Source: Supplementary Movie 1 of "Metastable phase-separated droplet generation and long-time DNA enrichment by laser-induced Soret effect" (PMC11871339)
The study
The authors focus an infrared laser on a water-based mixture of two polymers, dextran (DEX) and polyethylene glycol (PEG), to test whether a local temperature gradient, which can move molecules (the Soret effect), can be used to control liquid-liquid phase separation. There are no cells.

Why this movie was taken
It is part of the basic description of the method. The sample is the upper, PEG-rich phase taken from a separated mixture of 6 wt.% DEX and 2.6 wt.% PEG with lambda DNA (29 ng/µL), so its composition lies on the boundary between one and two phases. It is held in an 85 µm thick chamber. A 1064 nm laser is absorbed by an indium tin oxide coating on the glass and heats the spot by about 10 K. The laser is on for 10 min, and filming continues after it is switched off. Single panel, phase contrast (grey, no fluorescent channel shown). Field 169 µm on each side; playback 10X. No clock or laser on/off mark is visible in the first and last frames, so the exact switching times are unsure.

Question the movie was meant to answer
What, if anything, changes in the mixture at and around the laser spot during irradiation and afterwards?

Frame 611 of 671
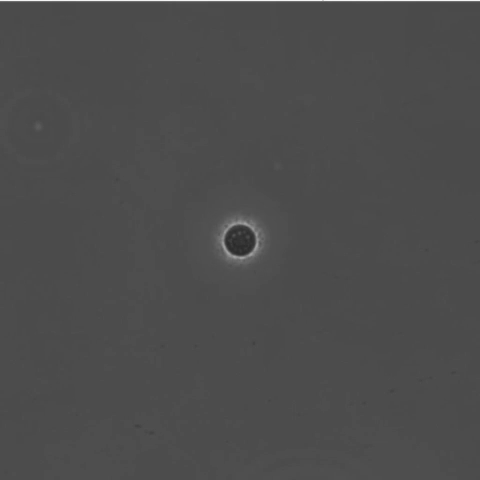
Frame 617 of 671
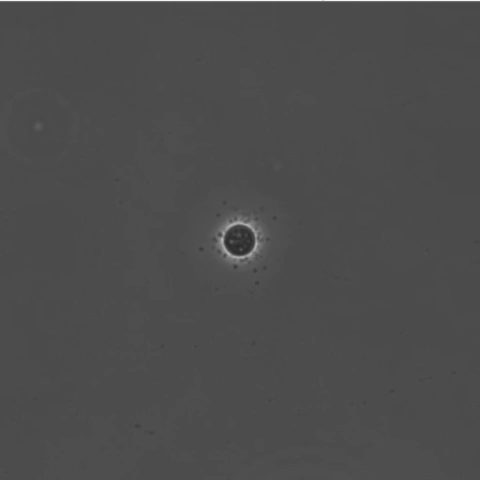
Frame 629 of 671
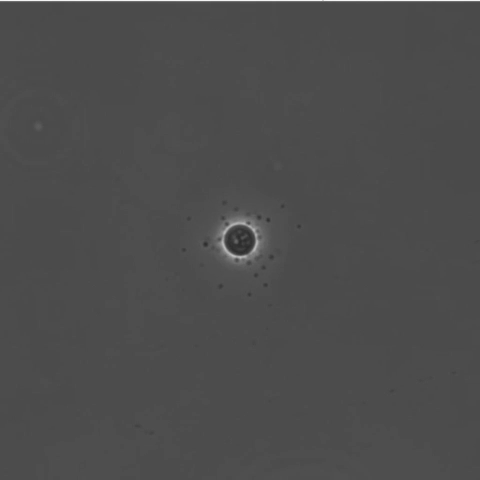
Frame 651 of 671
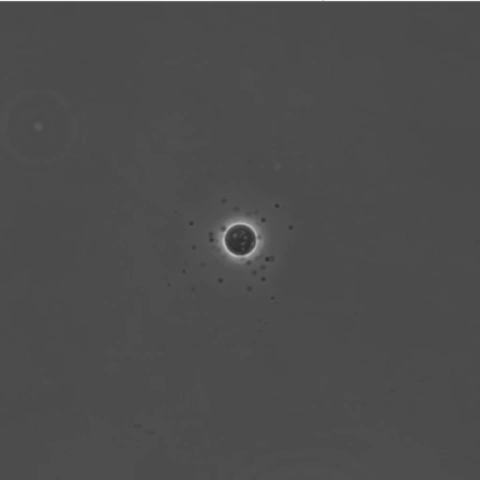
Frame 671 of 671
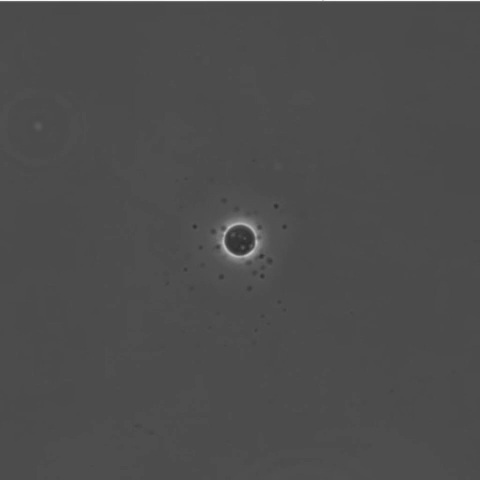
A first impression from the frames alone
Many satellites move toward the main droplet with the laser apparently off, while neighbours stay still and a few later move away. Seen: from 617 to 629 most sharp outer satellites shift about 1.5–3 µm inward from all sides. They shift similarly over nearly twice the time to 651, so the motion slows. Blurred ones and many near the rim stay put, and two faint outer ones drift away by 671. Movement from all sides excludes uniform drift. Inference: a residual PEG gradient around the former hot spot could pull dextran-rich droplets toward low PEG by diffusiophoresis, giving apparent long-range attraction without heating. An inward flow at one depth with return at another would explain why motion depends on sharpness and why some move outward.

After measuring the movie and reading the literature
Free satellite droplets drift inward after laser off
In one movie, after the heating laser is switched off, 19 of 20 freely moving small droplets lying 10 to 23 micrometres from the main droplet drift toward it at about 0.08 micrometres per second, while others nearby stay still; the cause was not tested.

First, what is missing. The cause needs inert tracers, depth and a polymer map, and none exists. The repeat I could test, Movie 5, showed no significant inward drift in four laser-off periods. What follows rests on one movie and one main droplet.

When the laser goes off (jump between frames 607 and 609), the dextran-rich domain sharpens and dozens of small droplets appear around it. I tracked them to frame 671 and split motion into radial and tangential parts. Of 29 droplets with enough mobile intervals, 24 moved inward. The effect lies at 10-23 um from the centre: 19 of 20 inward, 0.084 +/- 0.010 um/s, with no tangential drift; beyond that, 5 of 9, mean zero. The 23 um cut was made after seeing the data. Jitter is equal in both directions at short times, and the background is steady, so this is a bias on top of Brownian motion.

Some results cut across this. Two tracked droplets moved outward by about 0.7 um, and without the mobility split there is a small sideways displacement. Mobile droplets closest to the rim are slower.

The slowing described by the first reader is present in the average of all satellites. Among mobile droplets it is not resolved: 0.098, 0.086 and 0.084 um/s in three epochs, though 8 paired droplets leave room for some. Part of the slowing is that droplets stop: 15 of 37 late tracks are still, and six were caught stopping. I infer that most have stuck to the glass; depth was not measured, and six still tracks lie in the bright rim. Sharpness does not predict speed once distance is restricted, and the clearest outward droplet had first come inward.

Why inward is open. Shrinkage of the main droplet is too small and heat should be gone. The polymer cloud left by the Soret effect could act through a PEG gradient, with the sign seen for solid particles, or through interfacial tension, as in satellite condensates approaching a primary drop. It could equally sink and draw fluid in; my rough estimate gives a similar speed. The authors call convection negligible during heating, with no measurement in the passages read.

The paper says the satellites 'gradually coalesced into the main droplet', and Fig. 1d shows few left at 300 s. So the approach is partly reported; the speed, range and still/mobile split were not found in what I read. Fig. 2a was not opened. I rate this a new case of a known kind.

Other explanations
1. Density-driven flow, about 35%: a dextran-rich, denser cloud sinks and draws fluid inward above the floor. For: my rough estimate, with assumed values (6 kg/m3, 15 um, 8 mPa s), gives about 0.1 um/s. Against: no outward group at another depth was found (5 of 9 inward beyond 23 um), though depth is unmeasured. The authors call convection negligible, about heating, with no measurement in the passages read.
2. Marangoni/dialytaxis (inside the 45%): known for satellite condensates. Its sign here is unknown. No link to contrast, a crude size proxy, within 10-23 um.
3. Brownian chance, about 3%: short-lag jitter is equal in both directions, but 19 of 20 inward is not chance; 24 of 29 with no distance cut.
4. Shrinkage of the main droplet, about 1%: radius falls 5.61 to 5.23 um by half-height, or 14.9 to 12.3 px (5.2 to 4.3 um) by threshold. Even the larger, treated as a column, gives about 0.2 um at r 20 um.
5. Stage drift or magnification change, about 2%: background shift at most 0.15 px; still droplets do not move.
6. Residual heat, about 2%: should relax in well under a second over tens of um (established physics).
7. Tracking errors or something not listed, about 12%.

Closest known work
Nearest opened: PMC11082165 (passages): small satellite condensates swim to a primary drop at about um/s through self-made chemical gradients, attributed to Marangoni flow. Same: satellites approaching a larger drop. Differs: urease-driven BSA/PEG, no swimming below 25 um radius, no laser.
PMC11871339 (source, opened): same movie and satellites, reports gradual coalescence; no measured motion or cause found.
PMC11194826 (opened): solid particles excluded from PEG move to lower PEG in an imposed gradient.
PMC11223496 (opened): theory of fuelled condensates moving in gradients.
PMC10402192 (opened): peptide-DNA condensates move up a NaCl gradient.
PMC10383034 (abstract only): laser-driven solutocapillary transport of a sessile droplet.
Left as new: a speed, a range and a still/mobile split for micron-sized dextran-rich satellites after laser-off, in one movie.

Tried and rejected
Sharpness as an independent predictor (gone within 10-23 um). Outward return flow (no outward group). Main droplet shrinkage as pump (too small). Repeat in Movies 3 and 5 (not found). Slowing of the mobile droplets (not resolved). A spreading front of satellite formation: the outermost new track rises from 10 to 33 um but the median does not rise steadily. Registration on the upper-left speck (unstable). One script failed for lack of cv2.

